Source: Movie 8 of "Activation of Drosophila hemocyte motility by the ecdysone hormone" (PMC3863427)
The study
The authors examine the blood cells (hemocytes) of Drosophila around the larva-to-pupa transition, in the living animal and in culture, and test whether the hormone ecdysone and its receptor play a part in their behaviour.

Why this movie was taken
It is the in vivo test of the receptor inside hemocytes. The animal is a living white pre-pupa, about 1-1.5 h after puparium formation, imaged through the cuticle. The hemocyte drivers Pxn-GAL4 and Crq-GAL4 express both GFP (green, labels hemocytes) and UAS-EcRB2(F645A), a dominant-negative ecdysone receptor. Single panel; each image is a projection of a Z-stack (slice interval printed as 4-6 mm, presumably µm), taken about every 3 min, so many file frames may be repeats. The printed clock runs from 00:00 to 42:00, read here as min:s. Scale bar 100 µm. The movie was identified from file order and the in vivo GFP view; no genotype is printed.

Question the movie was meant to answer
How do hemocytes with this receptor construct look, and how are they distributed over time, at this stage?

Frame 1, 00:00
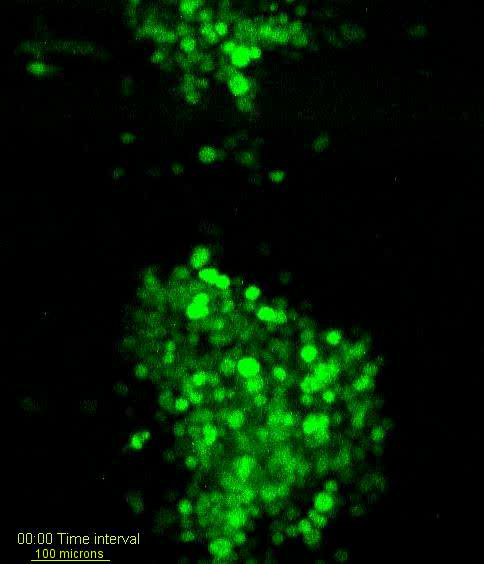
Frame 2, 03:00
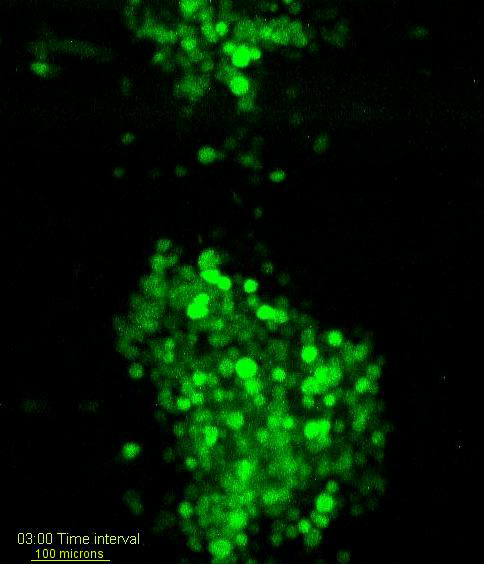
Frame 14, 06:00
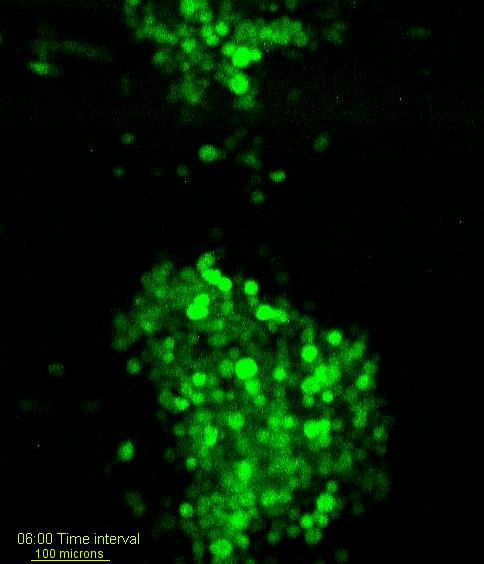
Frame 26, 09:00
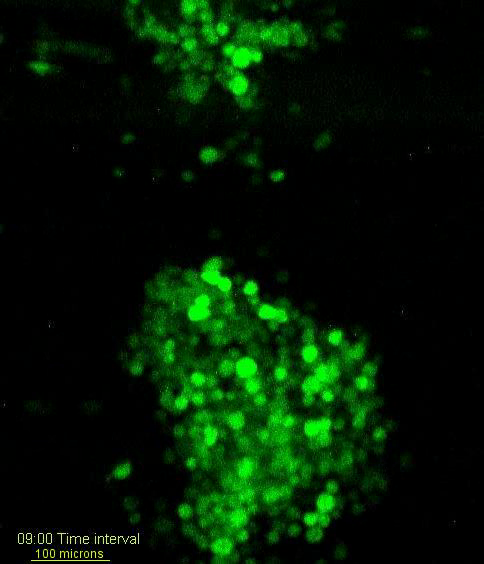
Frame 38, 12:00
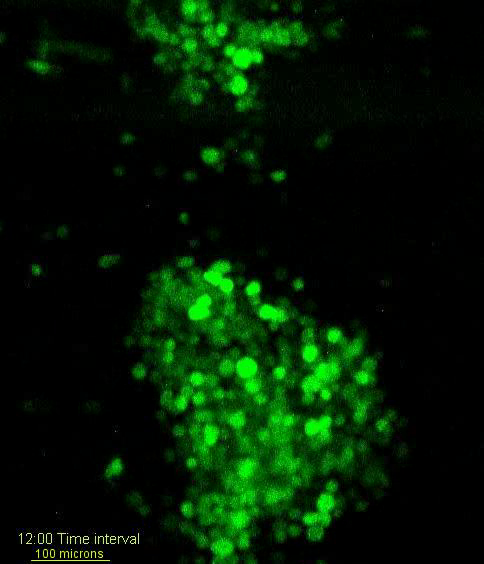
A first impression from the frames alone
Bright hemocytes stay fixed while dim ones move: reporter level may track receptor-block dose. Seen: over 42 min nearly all the brightest cells keep their positions and neighbours, while most cells that swing, leave or turn over are dim. Known: one GAL4 source drives both GFP and the dominant-negative receptor, so GFP brightness could roughly report construct level. Inference: some mobile cells may be weak expressers that escape the block, so this one animal could contain an internal dose series. The simpler reading is that dim cells lie deeper or outside the best-captured depth and are moved by hemolymph or tissue. Counterexamples are the fairly bright wandering lone cell and several very dim bodies that never move.

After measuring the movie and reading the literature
Brighter blood cells stay put more often
In one fly prepupa whose blood cells carry a hormone-receptor block, brighter cells held their positions more often than dim ones over 42 minutes, but place in the clump matters at least as much and an unblocked animal shows a weaker trend of the same kind, so this is not evidence for a dose series of the block.

The deciding tests, cell depth and construct level per cell, cannot be run on these projections, so only the pattern is tested here, not its cause.

Blood cells of the fly larva sit in patches under the cuticle and disperse at puparium formation. In this prepupa they make both GFP and a blocking ecdysone receptor. The first reader saw bright cells stay and dim ones move, and asked whether brightness reports the dose of the block.

The trend is real in this animal. Of the 40 brightest spots, 28 are still recognisable in place at 42 minutes, against 16 of 96 among the dimmest. By a second test, persistence rises from 0.32 in the dimmest fifth to 0.72 in the brightest, with chance near 0.10. A simulated field in which nothing moves gives only 0.80 to 0.93, so poor detection of dim cells explains a minority.

The dose reading does not follow. Among equally dim spots, 14 of 23 in the interior stay, but only 5 of 35 at the two margins. Stability follows that of neighbours at equal brightness (partial rho 0.33). With sharpness, edge distance and neighbours controlled, the link halves, from 0.38 to 0.19 (0.08-0.31). The GFP-only prepupa has the same sign, 0.29 to 0.47.

Several results go against my reading. Inside the interior bright spots still do better, 43 of 53 against 14 of 23. The control's slope is weaker, nearly flat away from edges (0.23-0.32 against 0.36-0.70), and not clear after position controls (0.06, -0.02 to 0.13). The whole-field difference excludes zero, although the matched-cluster difference does not. Flank cells move coherently, but so do interior cells, so a passive push is not shown. The control is another animal with different gain and turnover. On the other side, even the dimmest non-edge cells of the blocked animal are steadier than the control's, which argues against simple escape.

I infer that place, attachment and depth govern both apparent brightness and stability, at about 70%. A graded block keeps about one chance in eight; Fig. 4C does show neighbouring cells of unequal GFP.

The source paper states a complete lack of migration and does not relate brightness to motion. Regan and colleagues report the same immobility with another driver. What is left as new is a brightness-stability correlation in one animal. Depth-resolved stacks with a tagged construct and gain-matched GFP-only animals would decide it.

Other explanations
1. Reporter level tracks block dose and dim cells partly escape (about 13%). For: residual 0.19 after position controls; whole-field difference from control in partial rho 0.16 (0.03-0.31); steeper edge-excluded slope; cells of unequal GFP lie side by side in Fig. 4C. Against: matched-cluster difference not resolved (0.09, -0.12 to 0.31); 14 of 23 dim interior spots stay; the lone bright cell wanders; even the dimmest non-edge quintile is steadier than the control's (0.36 vs 0.23), so dim cells do not look simply unblocked. Co-variation of GFP and construct was never measured.

2. Detection and signal-to-noise alone (about 10%). For: the dimmest quintile fluctuates 0.107 in log brightness per step, the brightest 0.015, partly saturation; much of the patch-correlation slope. Against: static null far too shallow; dim interior spots are found again.

3. Real cell types or states, independent of construct (about 7%). Compatible with unequal sizes in Fig. 4C; not testable here.

Caveat: the control is another animal with other gain, saturation and crowding; its high turnover compresses any slope.

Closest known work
NEAREST, opened: PMC3812043 (Regan 2013). Same: hemocytes with EcR-B1 DN and GFP are largely immotile and do not disperse in prepupae; other EcR DN isoforms agree; 38.8% of DN cells still take up pHRodo, so residual function exists. Different: another driver; in the passages read, GFP level is not related to motion. Left as new: only a brightness-stability correlation in one blocked animal, cause unknown.
PMC3863427: source, opened.
PMC7005108, opened by keyword: Hml and Pxn drivers mark partly different plasmatocytes; no receptor dose or speed.
PMC12393715, opened by keyword: heterogeneous hemocyte motility in normal pupae; no reporter level.
PMC10560556, opened by keyword: pupal subtypes, including cells without detectable Pxn and crq; no motility-versus-dose test.
PMC4359741, not opened: Eater needed for sessile attachment.
Seven searches found no within-animal reporter-dose series; full texts outside these were not searched.

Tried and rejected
Noise only: static null at three noise levels, insufficient. Drift: measured and corrected. Patch correlation as sole measure: mostly signal-to-noise. Controlling local contrast removes the link (rho about 0), but contrast is nearly the same variable as brightness (rho 0.84), so it is over-control. Coherent flank motion as proof of passive push: weakened, since the interior is also coherent with non-overlapping patches. Bright right-flank cells moving as an argument: only 2 of 4 unique spots stay, too few to use. Movie 1: tracking near chance. Clean refutation by Movie 4: rejected, its slope is weaker and conditions differ.

